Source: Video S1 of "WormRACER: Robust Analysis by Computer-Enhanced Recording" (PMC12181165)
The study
The authors built software that finds worm outlines and midlines in videos of many C. elegans at once, and measures body area, length, crawling and swimming speed, and body bending.

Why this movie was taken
It is an example recording used for the figure on how the software handles worms that touch each other or themselves. Wild-type N2 hermaphrodite-strain worms, grown at 20 °C for 72 h after L1 synchronization, were washed onto an unseeded NGM plate and left at least 30 min for liquid to evaporate. Single grayscale view from an MBF Bioscience WormLab microscope; worms appear dark, with no fluorescent marker. In the first and last frames no tracking overlay, clock or scale bar is visible. The paper does not identify the small dark specks. About 0.13 s per frame, 1 min in total, if crawling.

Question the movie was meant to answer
How do the worms move and change posture, and when can each outline be told apart from the others?

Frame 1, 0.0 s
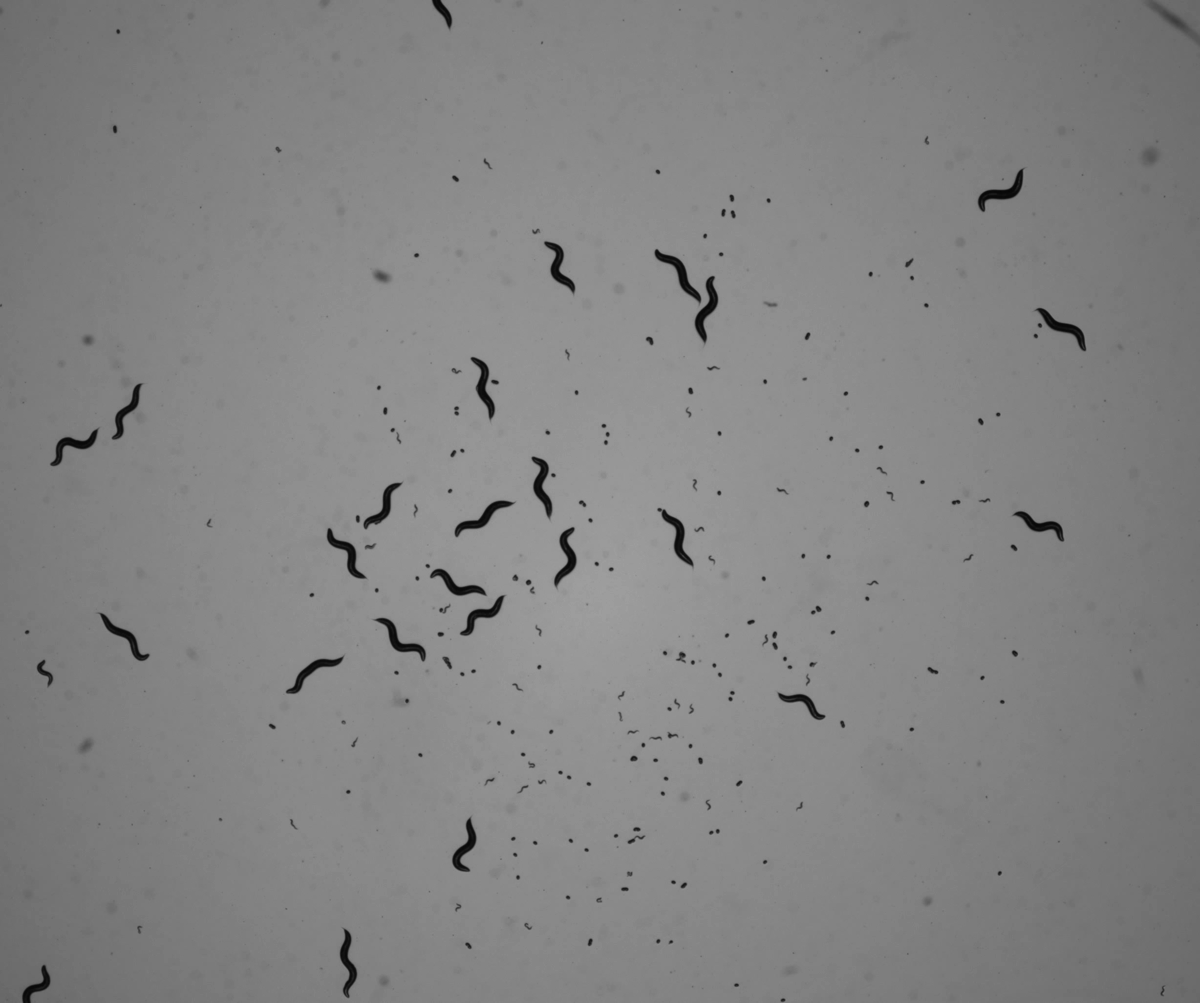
These are *C. elegans* adults, about a day into adulthood, crawling on agar without food. Each lies on its side, so the bends seen here are dorsal-ventral. From other work, excitatory cholinergic motor neurons contract body-wall muscle on one side while GABAergic neurons relax the opposite side. Proprioceptive coupling helps pass each bend along the body, and the pressurised body and elastic cuticle give the muscles something to work against. A thin water film presses the worm to the agar, which resists sideways slip, so a bend travelling tailward drives the worm forward.

The adults are mostly in shallow S-shapes, about one wave per body, the posture expected of crawling rather than the C-shaped bends of swimming. One frame cannot show who is moving or in which direction, though the finely tapered ends are probably tails. The tiny curved bodies are probably newly hatched larvae and many of the oval specks eggs, which would fit egg-laying adults, but the paper does not identify the specks.

Most adults are well separated, so each outline is distinct. In one pair, a tapered end lies against or almost against a neighbour's flank, where two outlines could merge. The movie will test how crawling and turning create and resolve such contacts.

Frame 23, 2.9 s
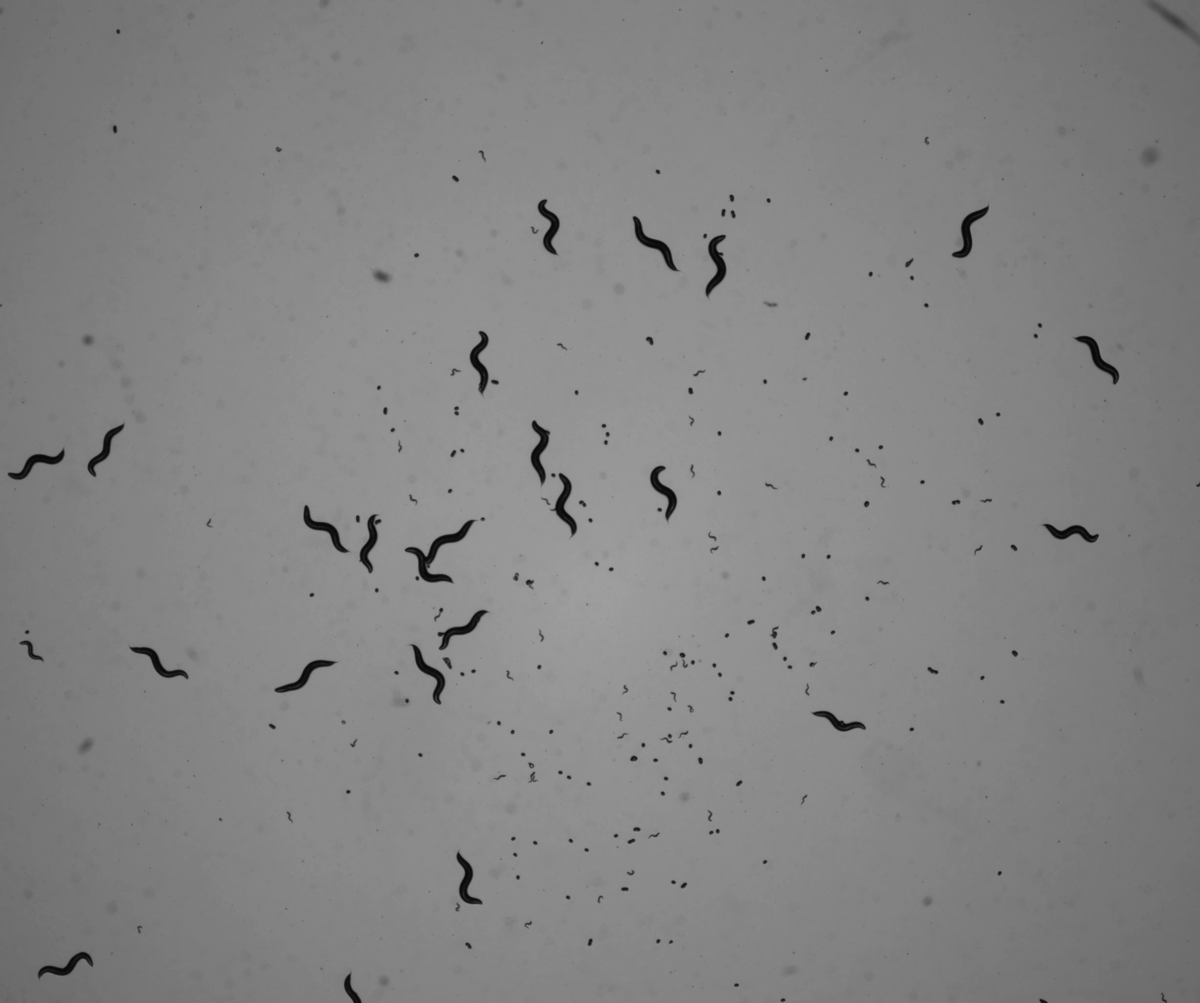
Most adults are crawling continuously, many covering roughly 0.5 to 0.8 of a body length in 2.9 s. Their S-shape is kept, but some bends have switched sides, as expected when alternating dorsal and ventral muscle contraction travels along the body. No clear reversal appears. One adult to the lower left of the cluster barely advances, so pace differs between animals. Headings differ too, arguing against drift or a single shared stimulus. In other work, worms taken off food first search locally with many reorientations and later roam with few (PMC12310198); after at least 30 min without food, these long forward runs probably belong to the roaming phase.

Crawling both ends and creates contacts. The close pair noted earlier separates as their bodies slide past each other. Meanwhile, two adults in the cluster converge by their leading ends, and by about 2.4–2.9 s their outlines join into a Y. Whether head touch will trigger backing, through mechanosensory neurons, is not yet visible.

The tiny curved bodies change shape and shift, supporting larvae; most oval specks stay put, consistent with eggs.

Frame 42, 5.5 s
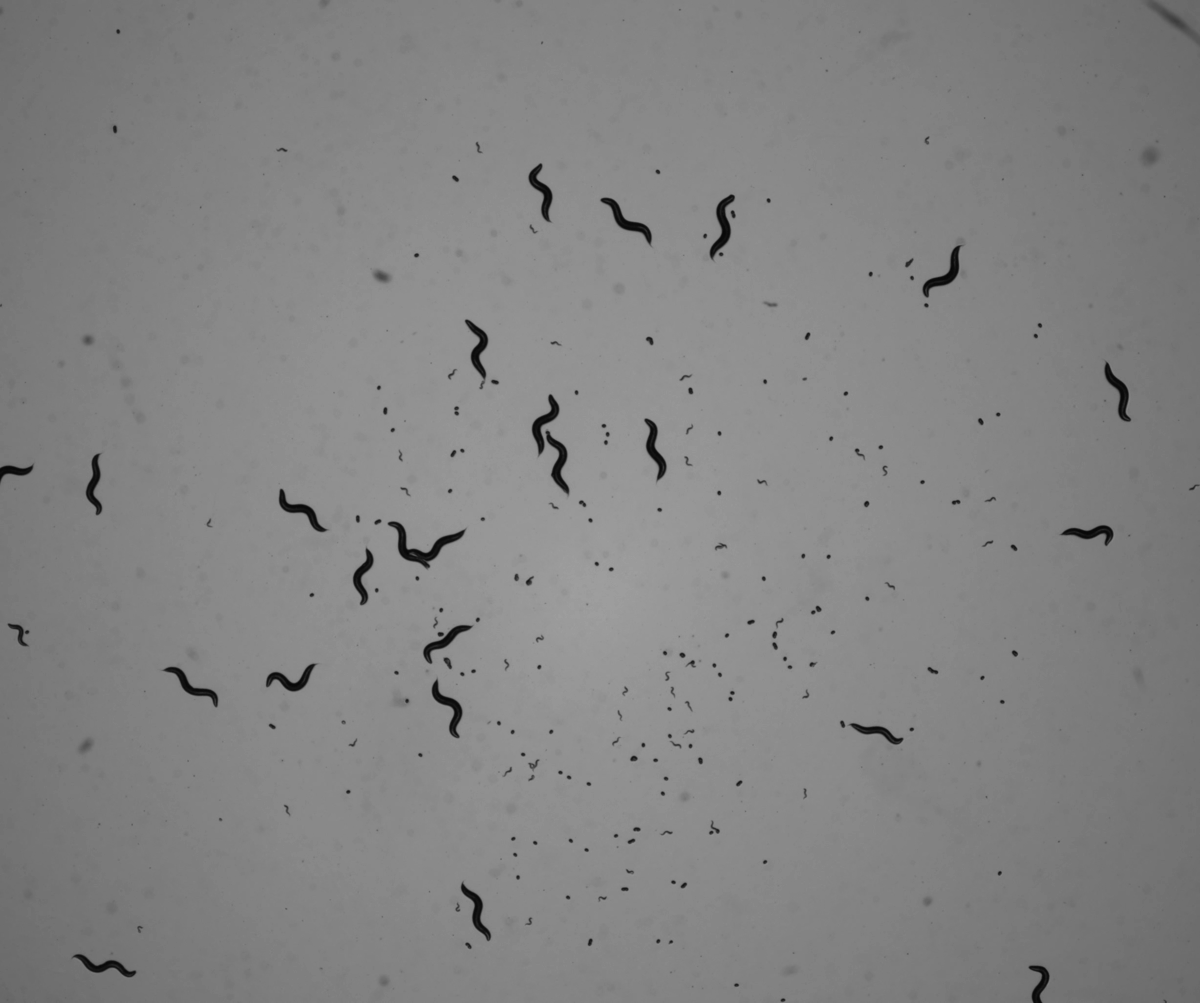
Contact does not visibly trigger backing in the joined pair, which answers the question left open earlier. One adult keeps crawling forward, so its partner's front end, first touching near its front, comes to lie along its rear flank, and the Y becomes a V. The partner advances only slightly, so touch may slow it, though a spontaneous slowdown would look the same. Gentle head touch can evoke reversal in other work, but responses vary with touch strength and habituation.

Nearby, one adult gains on another heading the same way. The leader swings its head sideways before continuing, and the follower's head reaches the leader's tail, so by 5.5 s their outlines nearly meet. This contact comes from a speed difference rather than from crossing paths.

Elsewhere S-waves continue, with many adults covering over half a body length. The slow adult lower left of the cluster bends more deeply with little advance, so it is still active. One adult enters and another leaves at the lower edge, while a third is partly out at the left.

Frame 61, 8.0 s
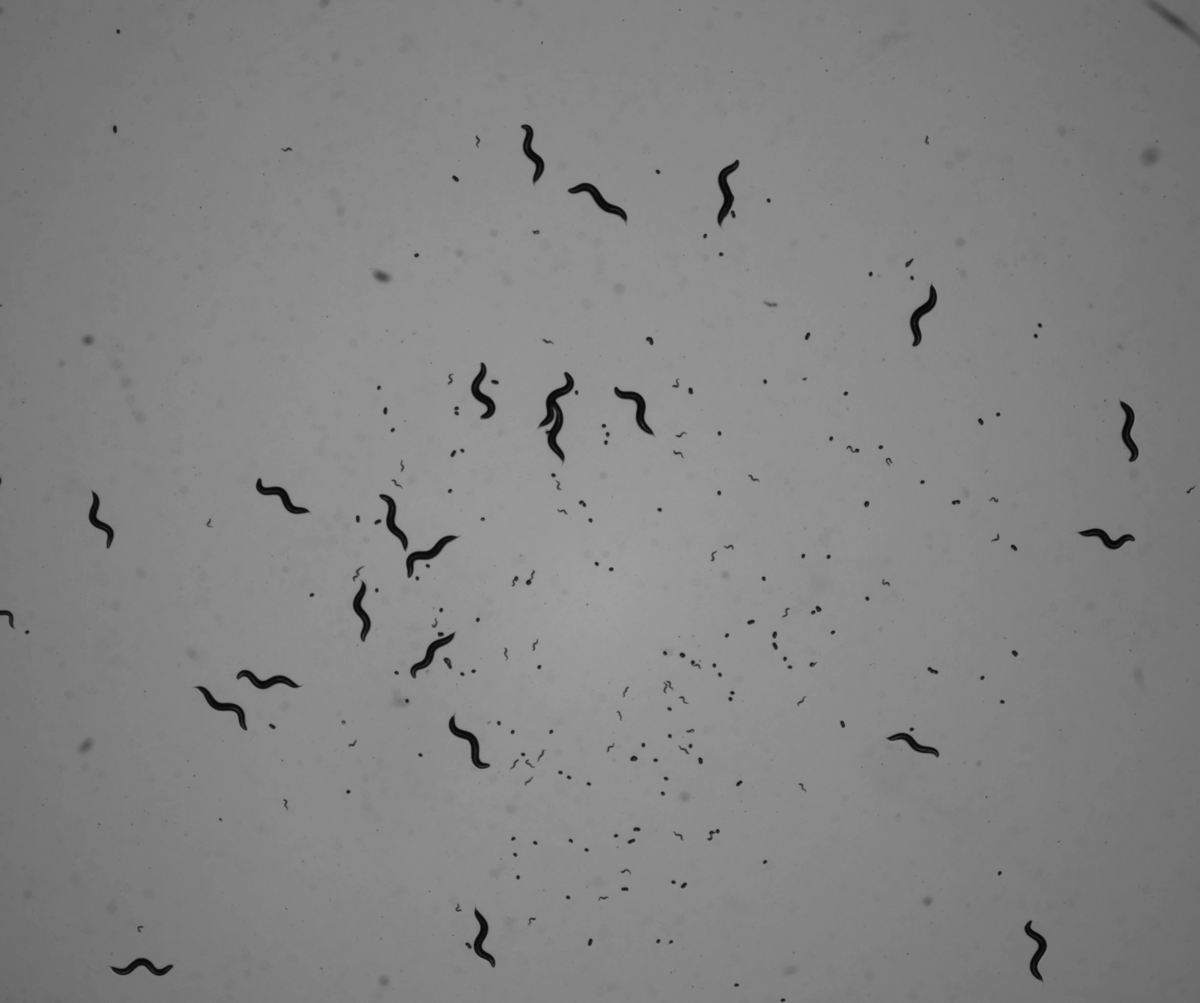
One adult near the upper edge of the cluster reverses: from about 5.3 s its body wave runs the other way and its tapered tail leads it back along its own track at about 0.3 body lengths per second, covering two thirds of a length by 8.0 s. No adult is within about a body length, so adult contact did not trigger it; in other work such backing often precedes a sharp turn.

The two contacts diverge, apparently because the animals differ in speed and steering. In the V-shaped pair, the adult that kept crawling draws its tail out along its partner, while the partner hardly advances but bends its front end away. By 8.0 s they are end to flank, just separating. That bend could be a touch-evoked withdrawal of the head or simply a search movement; the partner makes no clear reversal. The follower gains slightly on its leader and slides its head alongside the leader's tail; neither stops.

The slow adult lower left of the cluster flattens its deep bend and moves off by about 0.4 of a body length, so its slowness was temporary. It passes close to an adult heading the opposite way, and their outlines stay distinct.

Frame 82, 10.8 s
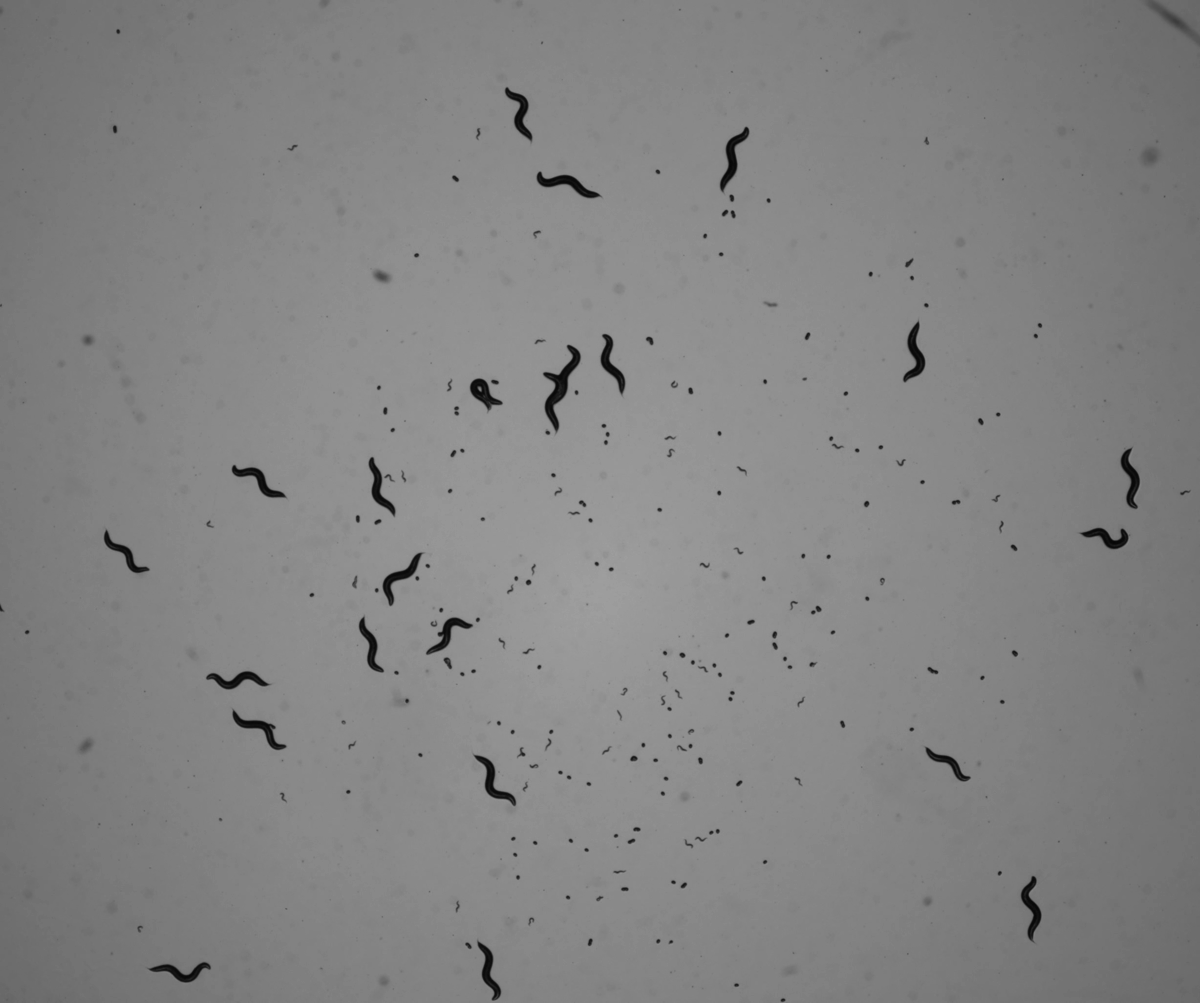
The adult that was backing up at the upper edge of the cluster ends its reversal and folds into what looks like an omega turn, the sharp turn worms use to change heading. Its front end, which had led before the reversal, hooks over by 8.6 s, meets its own flank by about 9.4 s and still closes a loop at 10.8 s. Sustained contraction along one side would produce this. Reversal followed by an omega turn is the known escape sequence, and deep turns in free crawling are biased ventrally (PMC5030097); the side is not visible here.

A second adult, low in the cluster, now reverses too. From about 8.8 s it slides tail-first by some 0.4 of a body length, with no adult touching it, so this backing is probably spontaneous.

The follower and leader advance about equally, so their contact persists. A short end now juts from the leader's far flank, probably the follower's head having crossed over the leader's tail. The former V-pair is fully apart: the partner that stalled crawls forward again. The oppositely headed adults at lower left pass closely and separate. At the far right, an adult slips back by about a tenth of its length, then hooks its front end.

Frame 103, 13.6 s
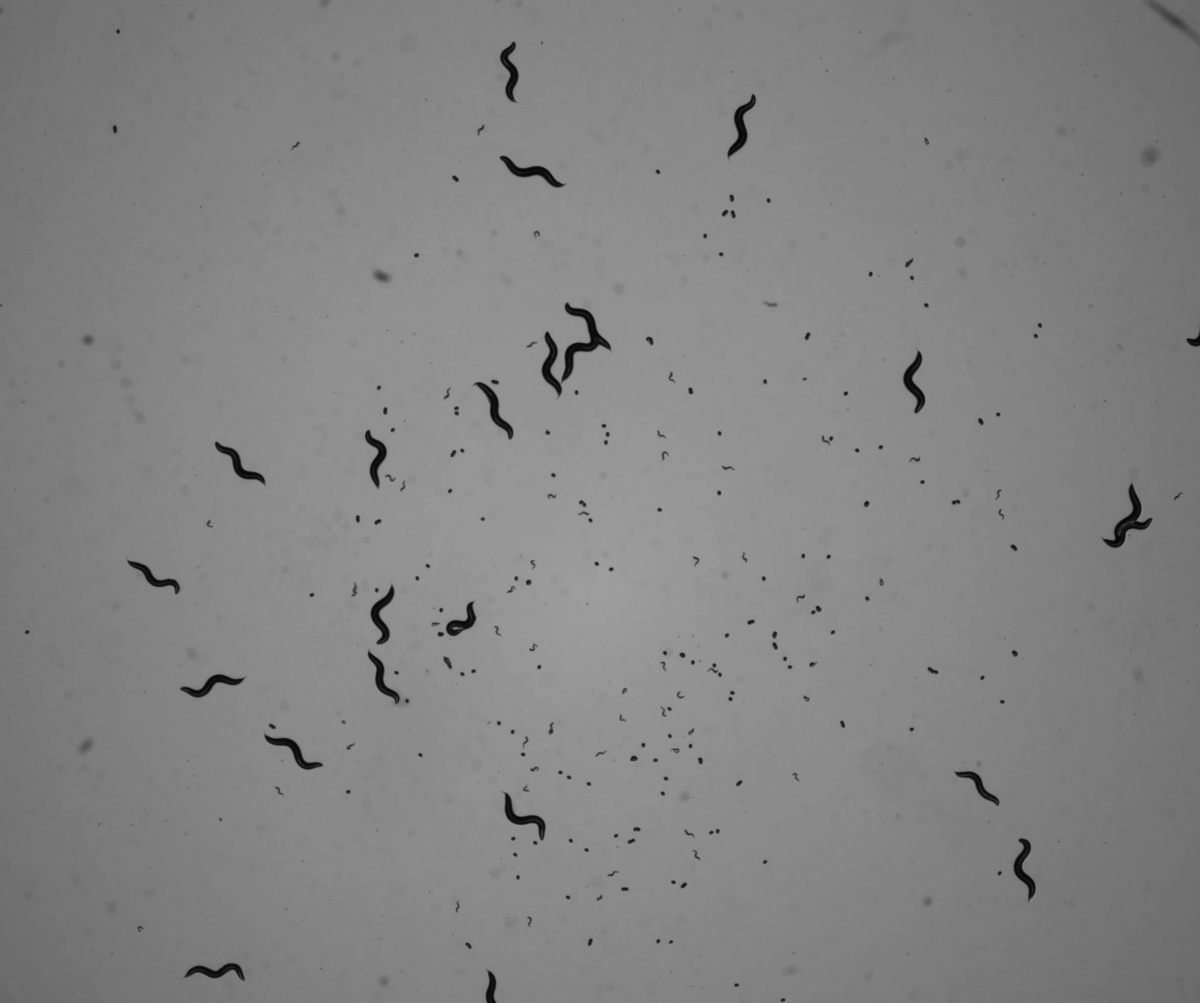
The adult that looped over itself now opens out, completing what looks like an omega turn. The loop parts at about 11.8–12.4 s, and the bend stays almost fixed on the agar while the body slides out through it, leaving a shallow S by 13.6 s. The last hooked end is then the tail; alternating contraction has presumably resumed, and head and tail can be told apart again.

The second adult, low in the cluster, repeats the sequence. It keeps backing until about 12.7 s, nearly 0.8 of a body length since it began, and its front end, which had led all its earlier crawling, curls over and closes a small loop by 13.3–13.6 s. Reversal thus passes into a one-sided bend that starts at the head.

The follower's jutting front end swings round and lengthens alongside the leader, supporting its identity as the head; the two separate by 13.6 s. Meanwhile the leader's front reaches the rear of a third adult, so one contact replaces another. At the far right, two adults meet front to front, and the one that had hooked pushes its front end out beyond the other's body, so it is crawling on rather than completing a turn.

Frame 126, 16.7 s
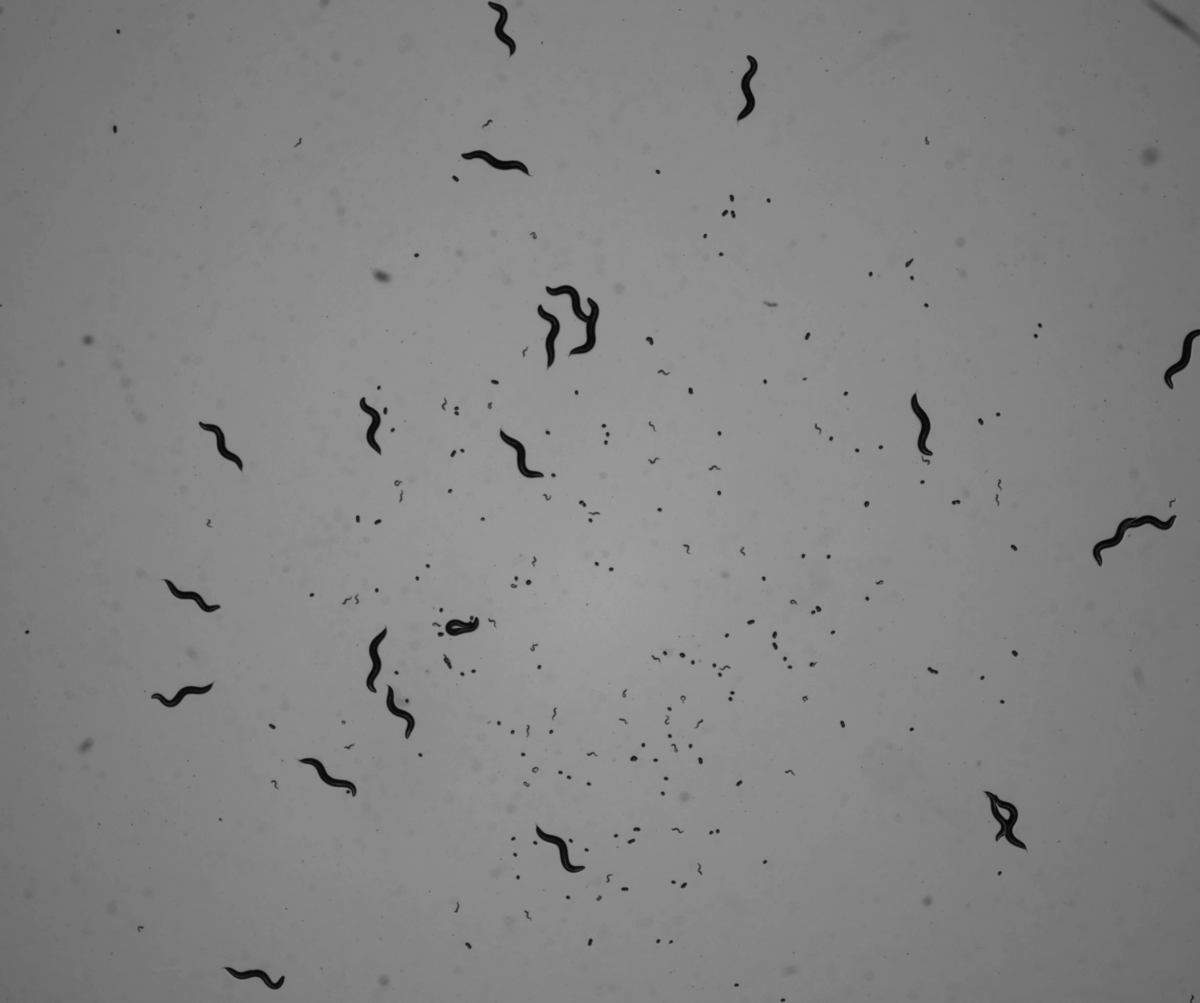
The adult low in the cluster tightens its coil while its body stays almost in place. Its curled head slides back along its own flank, so the small loop lengthens into a narrow hairpin with head and tail close together by 16.7 s. This fits an omega turn: after the reversal, one-sided muscle contraction folds the front half back, pointing the head along the way it had just backed.

At lower right, two oppositely heading adults meet head to head at about 15 s and slide past each other without visible reversal. By 16.7 s they are intertwined around small gaps. Even head-on contact does not override forward crawling here, perhaps because the touch is weak or habituated.

To the left of the coil, a faster adult briefly touches a leader's tail, then separates by about 16.2 s as both continue. In the upper trio, one front stays against the third adult's rear. The far-right pair stretches nearly end to end, apparently sliding apart but not yet separate. Another adult enters at the right edge, and one leaves below.

